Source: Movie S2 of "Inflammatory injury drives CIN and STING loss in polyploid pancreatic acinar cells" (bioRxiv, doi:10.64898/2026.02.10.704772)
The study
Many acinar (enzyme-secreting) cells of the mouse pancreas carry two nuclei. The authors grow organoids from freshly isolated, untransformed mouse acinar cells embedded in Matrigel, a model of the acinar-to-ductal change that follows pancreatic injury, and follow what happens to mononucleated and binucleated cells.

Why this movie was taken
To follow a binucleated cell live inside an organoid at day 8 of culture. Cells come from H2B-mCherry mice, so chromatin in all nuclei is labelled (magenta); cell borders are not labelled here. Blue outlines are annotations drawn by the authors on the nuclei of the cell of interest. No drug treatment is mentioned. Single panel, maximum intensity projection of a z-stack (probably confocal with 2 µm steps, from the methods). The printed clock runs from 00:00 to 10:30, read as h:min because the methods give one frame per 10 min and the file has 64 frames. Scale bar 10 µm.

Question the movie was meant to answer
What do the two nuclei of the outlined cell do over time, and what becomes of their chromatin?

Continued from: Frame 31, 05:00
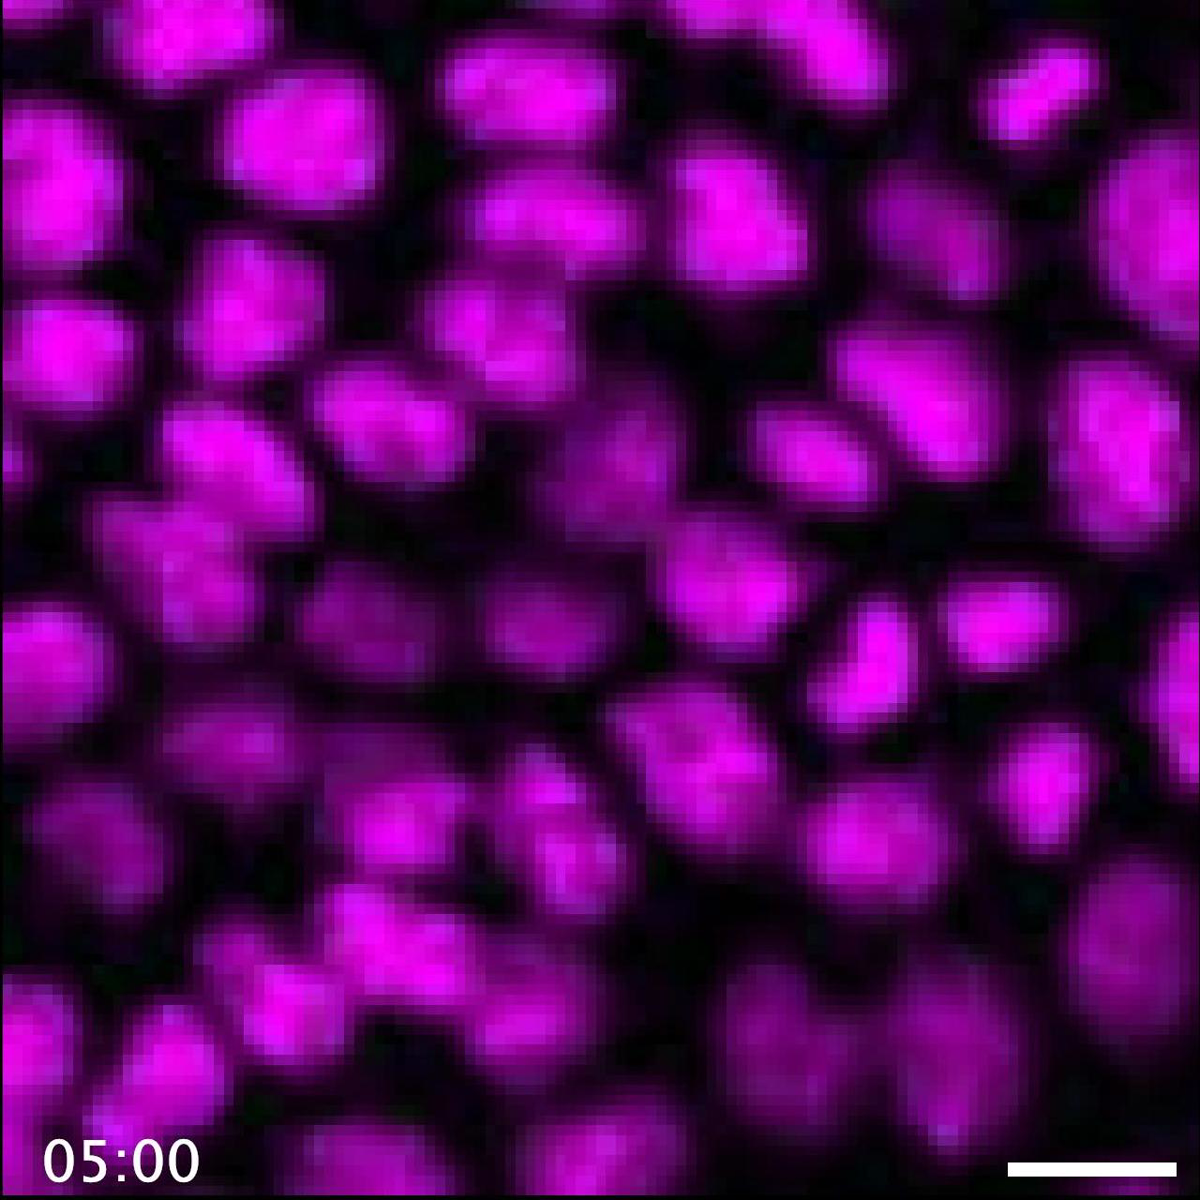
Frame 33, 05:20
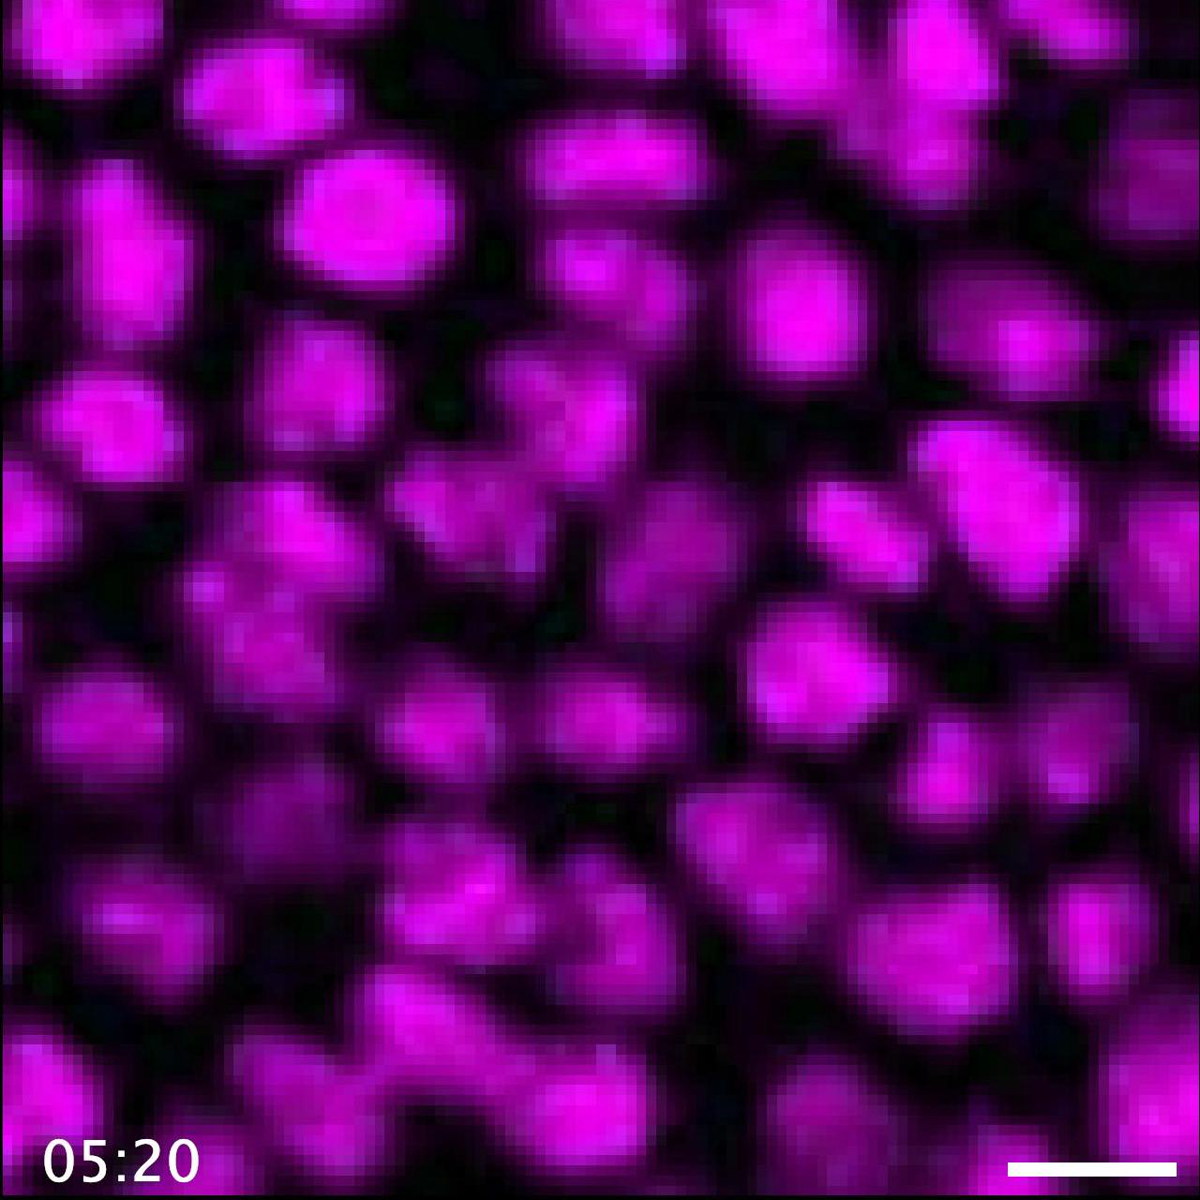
The two adjacent cells that separated their chromosomes at 04:50 are leaving mitosis. Their four compact H2B-mCherry sets, under 5 µm thick at 04:50, broaden into small nuclei about 5-6.5 µm thick by 05:20. Chromatin decondensation and nuclear re-formation probably explain this, as in the outlined cell after its division. The pace looks uneven: one daughter dims clearly from 05:00 to 05:20, whereas its sister at the far side stays bright and slim. Since sisters leave mitosis together, sinking or tilting in the imaged depth probably accounts for part of the difference.

Sisters do not draw back together. One pair stays about 13 µm apart and the other spreads from about 15 to 18 µm, as expected if each division ended in two separate daughters, though borders are unlabelled. The closest two nuclei, about 7-8 µm apart, come from different divisions, which shows how easily neighbouring mitoses can look like one multipolar group in a crowded epithelium.

No other cell clearly enters mitosis. A large neighbouring nucleus looks notched at 05:10 but smooth again by 05:20, more consistent with tilt or overlap than division. The organoid drifts another 6-7 µm with its cells largely in formation, and the original binucleated cell's progeny remain out of view.

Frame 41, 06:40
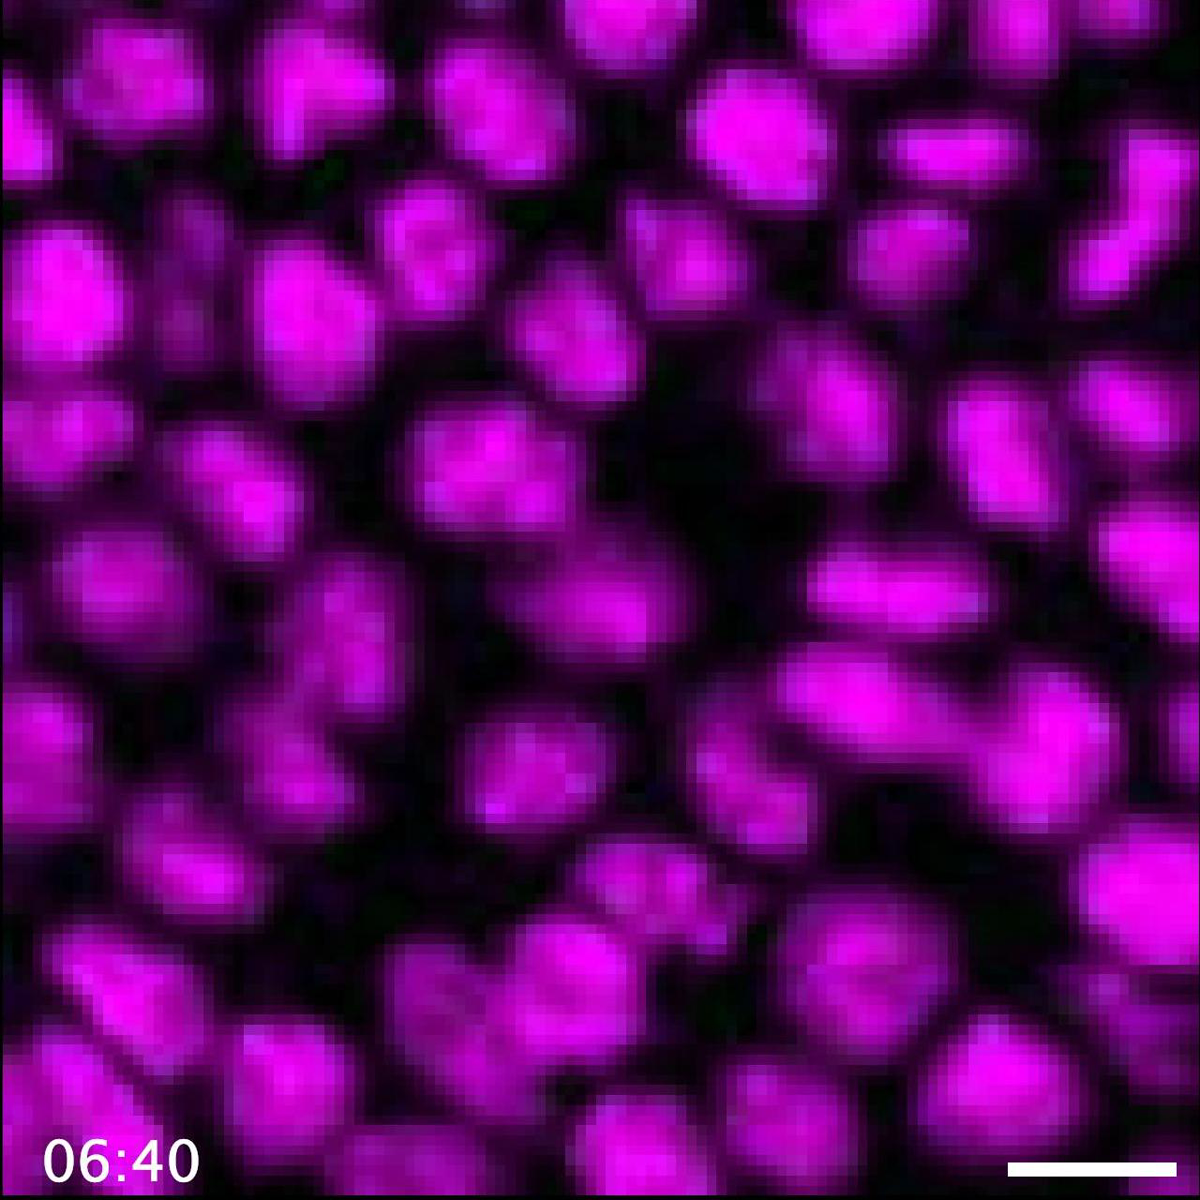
A neighbour of the now-lost binucleated cell has probably entered mitosis, so division continues in the organoid. Near the field edge, a mottled, interphase-like nucleus appears larger and dimmer by 06:30, about 9 µm across. At the position expected from the drift, a bright, curved H2B-mCherry bar about 10 µm long and 4 µm wide replaces it by 06:40. Condensed chromosomes gathering on a plate seen edge-on would explain this. The bend could reflect an unfinished or branched plate, but two narrow nuclei moving into depth remain possible. No sets have separated, and the cell's original nuclear number is unknown.

Elsewhere, two flattened, parallel nuclei brighten by 06:30 and resemble new daughters, but they appear as separate neighbours in earlier frames, so tilt or depth explains them better than anaphase.

The organoid moves roughly 26 µm, largely in formation. I cannot confidently follow the daughters of the two 04:50 divisions this far, so their later fate stays open.

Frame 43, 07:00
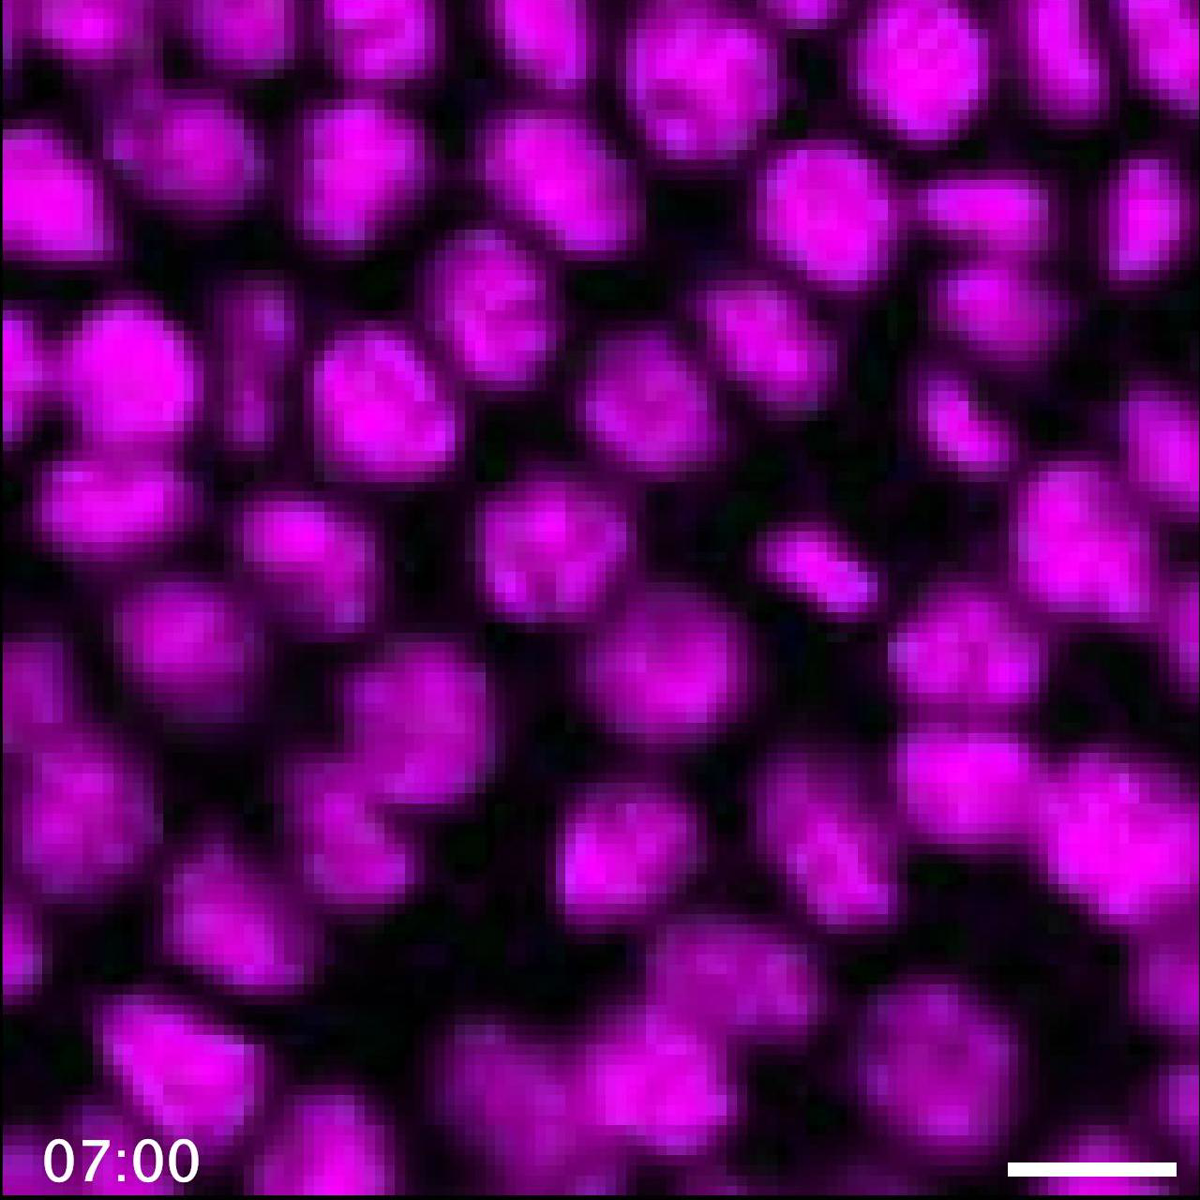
A neighbour of the lost binucleated cell completes chromosome separation, the clearest ordinary two-way division in this movie. At 06:40 its H2B-mCherry is already brighter on one side, possibly late prophase or prometaphase. By 06:50 it forms a compact bar about 11 µm long, consistent with a metaphase plate seen edge-on, and by 07:00 two shorter, parallel bars lie about 12 µm apart, separated across the former plate. Loss of sister cohesion and a bipolar spindle explain this well. The similar sets contrast with the outlined cell's three-way split, though this cell's original nuclear number and its cytokinesis cannot be seen.

The bent bar near the field edge broadens by 06:50 and partly leaves by 07:00, where one oval remains. It may have divided or simply tilted, so my suggestion of mitosis there stays unproven.

The two flattened nuclei now look rounder and mottled; tilt still fits, but re-expansion after an unnoticed mitosis is possible. Drift continues by about 6 µm.

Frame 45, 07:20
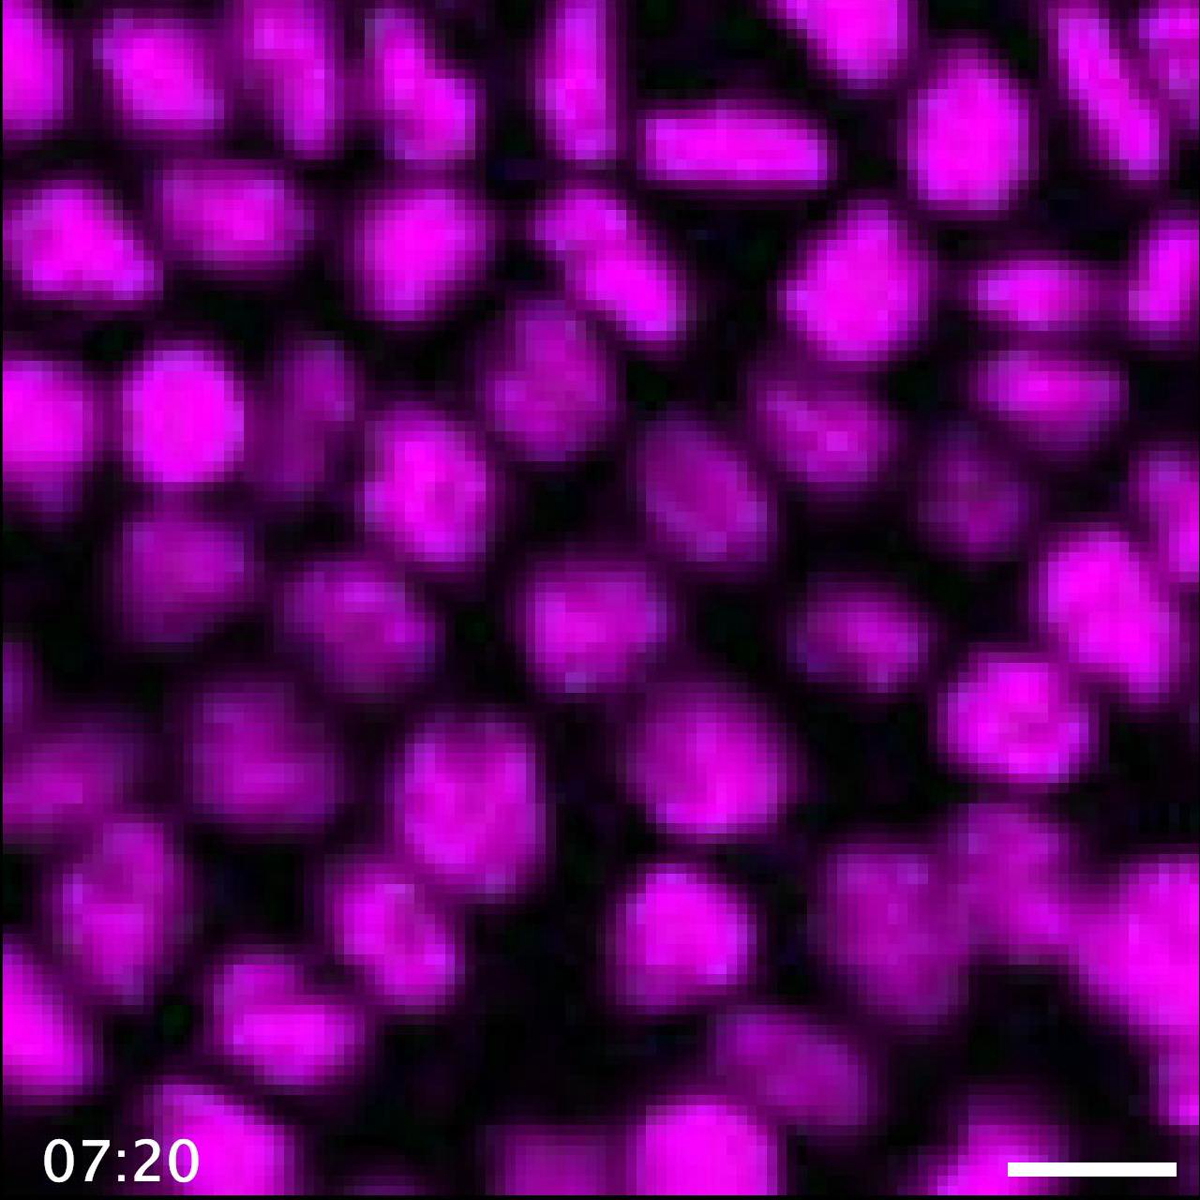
Two more neighbours of the lost binucleated cell appear to enter mitosis while the earlier dividing cell leaves it. In the clearest case, a large, mottled nucleus about 9 µm across becomes a bright, two-lobed H2B-mCherry mass by 07:10 and a straight bar about 11 by 4.5 µm by 07:20. This fits chromosomes condensing, being captured by a spindle and congressing to one metaphase plate seen edge-on. Only one nucleus is visible beforehand, and the plate shows no branches, unlike the outlined cell's. No sets have separated.

Near the field edge, a large, dim nucleus becomes a brighter ring around a dark centre by 07:10, probably a prometaphase arrangement around a forming spindle. It is brighter but partly out of view by 07:20, so its outcome is uncertain.

The two daughter sets seen at 07:00 grow broader and dimmer over 20 minutes, one slightly ahead. Chromatin decondensation and nuclear re-formation explain this, though depth may contribute to the dimming.

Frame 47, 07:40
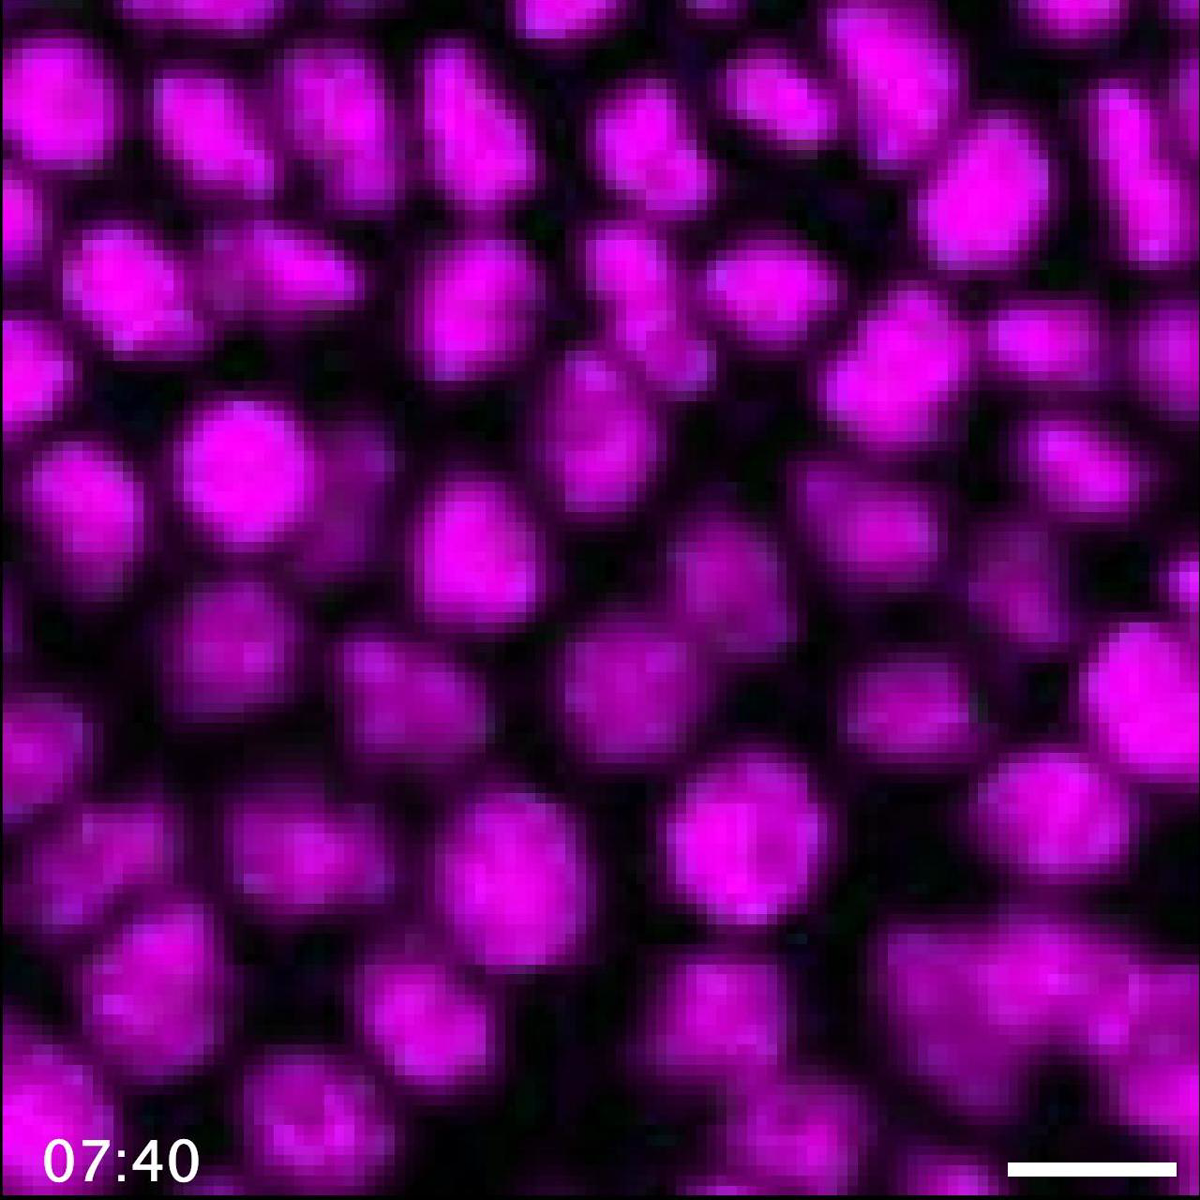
The neighbour that was in metaphase at 07:20 completes a two-way chromosome separation. Its single H2B-mCherry plate is gone by 07:30, replaced by two compact sets about 11 µm apart on opposite sides of where the drifting plate should be. This fits cohesin cleavage followed by spindle forces pulling sister chromatids to two poles. The sets are shorter than the 11 µm plate, as expected when chromosomes converge on the poles.

By 07:40 the spacing has barely changed, so most separation took 10 minutes or less. Both sets broaden and become oval, about 7 and 8 µm long, probably as chromatin begins to decondense. Their size difference may reflect tilt, and without labelled borders cytokinesis remains unseen.

Elsewhere, a large nucleus becomes rounder and brighter, but without clear condensation, so depth explains it as well as approaching mitosis. I cannot confidently follow the earlier ring-shaped mass to an outcome. The organoid drifts another 5 µm or so, largely in formation.

